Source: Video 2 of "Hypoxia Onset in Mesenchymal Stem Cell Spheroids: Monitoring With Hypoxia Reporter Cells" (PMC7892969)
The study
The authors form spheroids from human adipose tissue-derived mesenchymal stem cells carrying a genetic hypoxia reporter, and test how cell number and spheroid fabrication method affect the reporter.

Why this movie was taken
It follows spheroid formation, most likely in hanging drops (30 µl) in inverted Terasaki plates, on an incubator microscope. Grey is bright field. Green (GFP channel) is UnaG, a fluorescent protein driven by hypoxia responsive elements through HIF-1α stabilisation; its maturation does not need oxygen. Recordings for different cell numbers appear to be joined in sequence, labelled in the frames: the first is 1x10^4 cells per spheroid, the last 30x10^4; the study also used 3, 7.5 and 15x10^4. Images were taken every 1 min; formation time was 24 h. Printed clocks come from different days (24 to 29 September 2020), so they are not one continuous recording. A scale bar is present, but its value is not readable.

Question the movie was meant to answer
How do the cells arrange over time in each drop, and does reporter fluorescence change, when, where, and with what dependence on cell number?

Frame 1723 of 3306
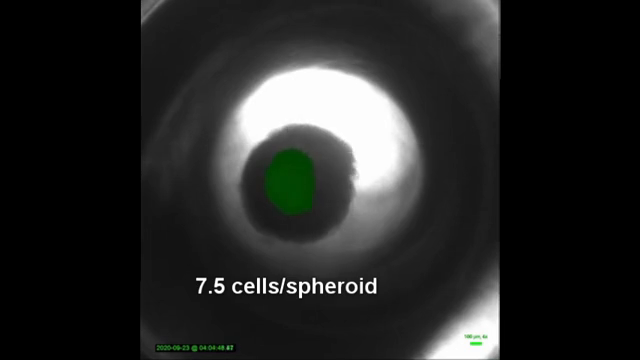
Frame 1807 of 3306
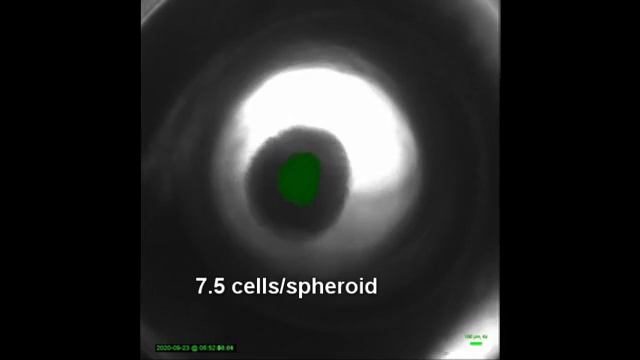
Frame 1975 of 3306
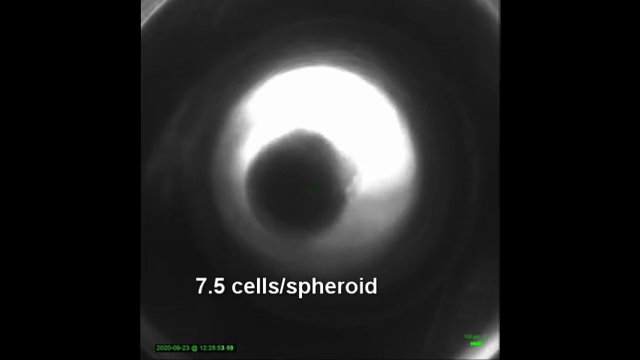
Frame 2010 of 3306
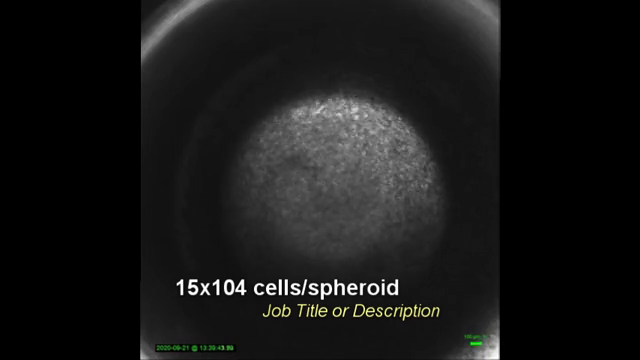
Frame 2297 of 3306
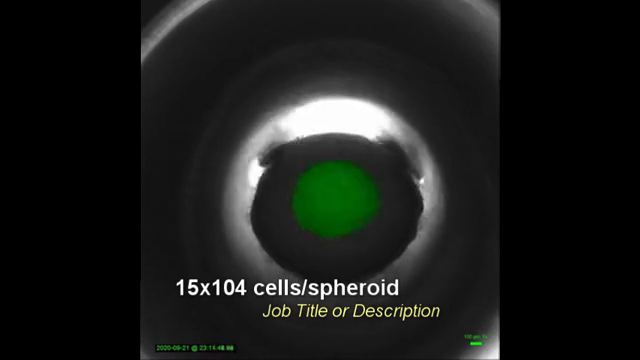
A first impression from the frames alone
Hypoxia reporter fades almost completely while the spheroid stays intact. Seen: the UnaG area peaks near frame 1745, shrinks steadily and is down to specks by frame 1975, while the outline changes little and the tissue stays dark. The 150,000- and 300,000-cell tissues keep their signal for far longer. Established: UnaG is a stable protein that needs bilirubin, and its signal can be lost by light-driven bilirubin oxidation. Inference: the core may have adapted (lower respiration, HIF-1α feedback), died, run out of bilirubin, or bleached under repeated imaging. Bleaching alone must explain why the larger tissues, imaged in a similar way, did not fade, unless their continued synthesis outpaces it. An intermediate size with a transient response would be a notable regime.

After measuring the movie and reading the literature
Fading hypoxia signal is exaggerated by display cut-off
The green low-oxygen signal in one 75,000-cell stem cell cluster does weaken over about seven hours, but a display cut-off turns a partial dimming of unknown final depth into an apparent disappearance, and why it dims was not tested.

A hypoxia reporter switching on and off again in a spheroid of intermediate size would suggest a core that became short of oxygen and then recovered. The tests that would show this (raw GFP, sparse excitation, added bilirubin, oxygen over time) cannot be run on this file, so the cause is untested.

What is seen is one drop. Its green area rises to 3064 px at frame 1753 and is 0 at 1975, over about seven hours. But the overlay has a hard cut-off: inside the core, displayed green runs only from about 50 to 72. While the area lost 77%, the maximum lost about 7%. The brightest 100 pixels lost 17% over 6.5 h and about 29% by the last measurable frame. Beyond that the final value is unknown. 'Almost completely' is therefore not shown.

Does the cut-off also create the contrast with larger tissues? Only in part. Of three drops that fluoresced, two dimmed. The 150,000-cell one lost 14% from its brightest pixels in six hours, then levelled off; the 300,000-cell one brightened for most of its run. When I gave the 150,000-cell tissue the same relative cut-off, its area halved but did not vanish. This goes against my first reading: the smaller drop faded more deeply.

It also moved. It shrank 14% in area, and two sudden losses of green coincide with changes of pose.

On the same microscope, at the same stated interval, 9 of 9 wholly visible microwell spheroids in Video 3 dimmed to 0.50-0.72 of their peak. In Video 1, imaged every ten minutes, the 75,000-cell spheroid held a plateau, but up to a quarter of its pixels were saturated, and the nearly unsaturated 150,000-cell spheroid fell about 28%. Imaging rate is therefore not cleanly separated from platform.

The paper plots no time course and does not report the fade. Its 24 h images and flow data show 75,000-cell hanging-drop spheroids still fluorescent, which goes against a general loss. Oxygen rising from about 1% to 6% as size decreases fits easing hypoxia. The nearest opened work shows that light destroys UnaG's bilirubin, which fits bleaching.

My verdict: real dimming in one drop (shown); near-complete loss exaggerated by the display (very likely); light-driven bilirubin loss and easing hypoxia equally likely (inference). Nothing wider than this drop is claimed.

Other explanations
1. Real easing of hypoxia with continued reporter turnover, about 40%, not separable from the above. For: size order (7.5 fades, 15 partly, 30 brightens); endpoint oxygen about 6%, 2.7% and 1% in these hanging-drop sizes (Figure 4A); the sensor is HRE-dUnaG, which I recall as destabilised but could not verify, so the reader's 'stable protein' is doubtful. Against: endpoint spheroids of this size still fluoresce; the spheroid was compacting; no oxygen time course.
2. Rotation, focus or optical path, about 15% as main cause. For: two steps (9% and 20% of area) at pose changes, core drifting across the spheroid. Against: smooth decline between 1813 and 1927 with little movement. Focus in the GFP channel is untested.
3. Core death, about 5%: no disintegration seen; no viability data.
4. HIF feedback under continued hypoxia: cannot be told from rival 1.

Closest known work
Nearest opened: PMC6959352 (passages): UnaG is switched off by 488 nm light through bilirubin photo-oxidation, more slowly without oxygen, and restored by fresh bilirubin. Same: reporter and possible mechanism. Differs: purified protein and super-resolution intensities, no spheroids, no HIF readout. PMC7892969 (source, opened): same movie; onset and endpoints, not the fade. PMC11067257 (opened, passages): HRE-eGFP-ODD tumour spheroids, reporter falling within hours under respiration inhibitors. Same: core reporter signal that falls. Differs: drug-induced, other reporter and cells. PMC8093618 (abstract only): same light-off, ligand-restore behaviour for eUnaG. Left as new: only the description of spontaneous dimming in one hanging drop, cause unknown. The original dUnaG paper and the authors' 2020 reporter paper were not found in the open collection.

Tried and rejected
My first claim, that the cut-off explains much of the size contrast, came out weaker: at a matched relative cut-off of 0.7 the 15x10^4 area does not vanish. The Video 1 contrast also weakened, because its 7.5x10^4 and 3x10^4 plateaus are partly saturated. The matched test is not usable for 30x10^4, whose peak is set by small bright spots at one frame (225.8 at 3115). Rejected: bright-field lamp change; splicing during the fade (one irregularity at 1735-1741, before the peak); drift or a fixed mask as the cause of the Video 3 fade. Literature searches found no published transient reporter response in MSC spheroids, which is weak evidence given the limited collection.

